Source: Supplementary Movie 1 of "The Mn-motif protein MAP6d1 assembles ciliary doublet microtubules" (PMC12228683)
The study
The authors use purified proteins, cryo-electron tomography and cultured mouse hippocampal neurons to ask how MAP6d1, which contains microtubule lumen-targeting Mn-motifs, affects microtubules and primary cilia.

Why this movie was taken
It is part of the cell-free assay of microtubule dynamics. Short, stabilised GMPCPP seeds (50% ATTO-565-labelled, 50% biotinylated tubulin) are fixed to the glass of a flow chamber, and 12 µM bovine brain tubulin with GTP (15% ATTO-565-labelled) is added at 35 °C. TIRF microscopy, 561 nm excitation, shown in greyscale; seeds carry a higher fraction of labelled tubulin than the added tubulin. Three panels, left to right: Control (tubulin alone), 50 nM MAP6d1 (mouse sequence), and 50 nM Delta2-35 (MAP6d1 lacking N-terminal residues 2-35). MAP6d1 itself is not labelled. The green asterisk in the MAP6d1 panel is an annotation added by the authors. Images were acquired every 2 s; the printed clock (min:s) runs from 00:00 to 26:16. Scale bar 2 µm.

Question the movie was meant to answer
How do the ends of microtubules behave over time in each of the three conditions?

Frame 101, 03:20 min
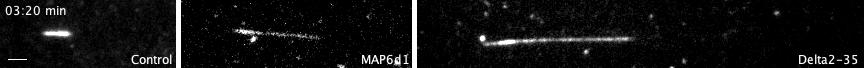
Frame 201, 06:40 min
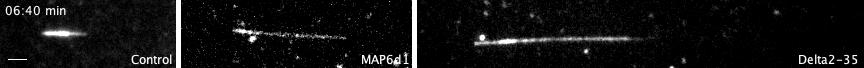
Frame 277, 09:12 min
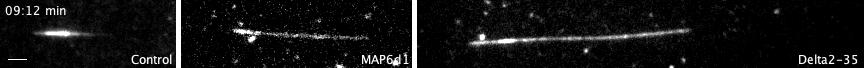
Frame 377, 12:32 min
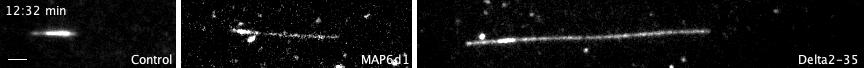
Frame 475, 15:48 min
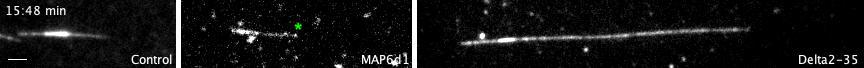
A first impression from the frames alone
Shrinking ends appear to stop where the same tip had earlier slowed while growing. Seen, at contact-sheet precision: the MAP6d1 tip advanced only about 0.3 µm from 00:44 to 01:28, within about 0.3 µm (relative to the seed) of where it later paused for twelve minutes. It slowed again from about 04:32 to 05:12, roughly 0.5 µm short of the 11:28 rescue. The Delta2-35 long tip barely moved from 18:44 to 19:28, near where its 22:12 catastrophe was rescued. The control tip seemed to slow near 17:12-18:00, close to its 22:44 stop, although it was partly out of the TIRF field. Established: retained GTP-tubulin, defects and repair sites can favour rescue. Inference: a growth slowdown may leave a structural mark in the lattice (defect, tapered tip that filled in, or bound MAP6d1) that later stops peeling, giving the lattice a memory, perhaps strengthened by MAP6d1.

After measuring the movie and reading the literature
Shrinking microtubules show no clear slowdown memory
When the microtubule tips are tracked frame by frame, at most one of four stops falls within 0.3 µm of a place where the same tip had earlier slowed, no more than chance predicts, so this movie does not show that shrinking ends stop where they slowed before, although four stops are too few to rule out a loose link.

The proposal is that an end which slows while growing leaves a mark that later stops shrinkage there. The decisive tests, many kymographs scored blind and labelled MAP6d1, cannot be run on this movie. It offers four stops on three microtubules: a rescue and a long pause with MAP6d1, one rescue with Delta2-35, and a brief stop in the control.

I corrected stage drift (up to 0.4 µm in the MAP6d1 panel) and tracked the growing ends. The tracker recovers the visible Delta2-35 deceleration at about 2:20 (2.07 to 0.77 µm/min).

Only 0-1 of 4 stops, depending on detector setting, lie within 0.3 µm of a slowdown, the distance claimed; chance expects 0.7-1.7. Four of four would have been significant, so the test could have succeeded. Of slowdowns in lattice that the ends shrank back to, 0 of 10, 0 of 7 and 2 of 18 had a stop within 0.4 µm. Against my reading, 3-4 of 4 stops lie within a looser 0.65 µm (P=0.08-0.18), so a loose link is not excluded.

The headline case fails. Where MAP6d1 paused for twelve minutes, the tip had grown at 1.04±0.13 µm/min, near its usual speed, and advanced 0.68 µm, not about 0.3. Only the noisiest setting marks a brief dip nearby. The other MAP6d1 slowdown came earlier than stated, mostly 0.6 µm or more from the rescue, at a spot that stayed on the glass after the microtubule vanished. The Delta2-35 slowdown is real, but shrinkage stopped 0.5-0.7 µm before reaching it. The control slowed 0.4-0.5 µm from its stop, while its outer end flickered in and out of the illuminated layer.

Supplementary Movie 2 cannot test the idea. The paper's text, Figs 1 and 3 and Supplementary Figs 1 and 4 report rates, rescues and pauses, and rescue at MAP6d1-assembled lattice, but not this comparison in what I read. The general idea is known: CSPP1 binds slowed or perturbed ends and makes pause and rescue sites, and drugs at perturbed ends leave stable rescue sites. Growth with GTP also fluctuates normally.

Seen: positions, speeds and lack of close matching. Inferred: chance proximity. Untested: any structural mark or MAP6d1 loading. One small lead, a single event, is that the long pause sits at the edge of a bright tubulin speckle.

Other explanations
(a) Contact with a surface spot or aggregate marks some sites: about 12%. For: the MAP6d1 slowdown coincides with a spot at x=322 that stays on the glass, and the second shrinkage dwells at about 318-325 for 16-20 s there. The pause lies at the outer edge of an on-lattice speckle at 295-298. Against: local brightness just inside the four stops is at percentiles 91, 72, 18 and 87, so no general rule.
(b) Lattice memory, a growth slowdown leaving a mark that stops shrinkage: about 8%. For: the weak 0.65 µm trend; the principle is established with other agents. Against: no match at 0.3 µm beyond chance, slowdowns passed without stops, MAP6d1 and defects not visible.
(c) TIRF-field artefact, for the control slowdown only: about 10% as the main source. For: flicker and an apparent jump afterwards. Against: a whole-segment brightness test found only 8% dim frames around the slowdown, and a bright terminal blob in frames 685 and 697-703 suggests the control stop itself is real.

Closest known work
Nearest, opened: PMC9948759 (passages). CSPP1, a luminal ciliary protein, binds ends that grow slowly or undergo growth perturbation, causes pauses, and at low dose makes zones that trigger rescue. Same: growth perturbation leads to a pause or rescue site. Differs: labelled CSPP1, direct demonstration. What would be new here is only MAP6d1 or tubulin alone doing the same, which this movie does not show.
PMC8713758, opened (passages): stabilising drugs bind perturbed ends and leave stable rescue sites; cites Rai et al. 2020, 'Taxanes convert regions of perturbed microtubule growth into rescue sites', which my searches did not return.
PMC3260198, opened (passages): GMPCPP islands slow shortening and induce rescue; no slowdown link in what I read.
PMC9064298, opened (passages): growth with GTP fluctuates without any MAP.
PMC7280784, not opened (abstract opening): defect repair and GTP-tubulin islands promote rescue.
PMC12228683, source, opened: rescue at MAP6d1-assembled lattice.

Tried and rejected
Per-frame erf fitting of the MAP6d1 tip: jumped to the speckle near 328-330 in some frames; replaced by a constrained path tracker checked on the kymograph. Dwell time at each stop: percentiles 15-89, not consistent; one favourable value (Delta2-35, ±3 px dwell with ±5 px search, rank 1.0) fell to 0.68 with a ±5 px window. Speckle rule: percentiles 91, 72, 18, 87. Whole-segment brightness as a test for the control leaving the TIRF field: weak. Delta2-35 apparent stop at x=628 from 5:40 to 8:56: not a stop, the end left the field and returned longer. Not tracked: the slower (minus) ends, and control growth before about 11:20, whose shrinkage ran back to the seed.

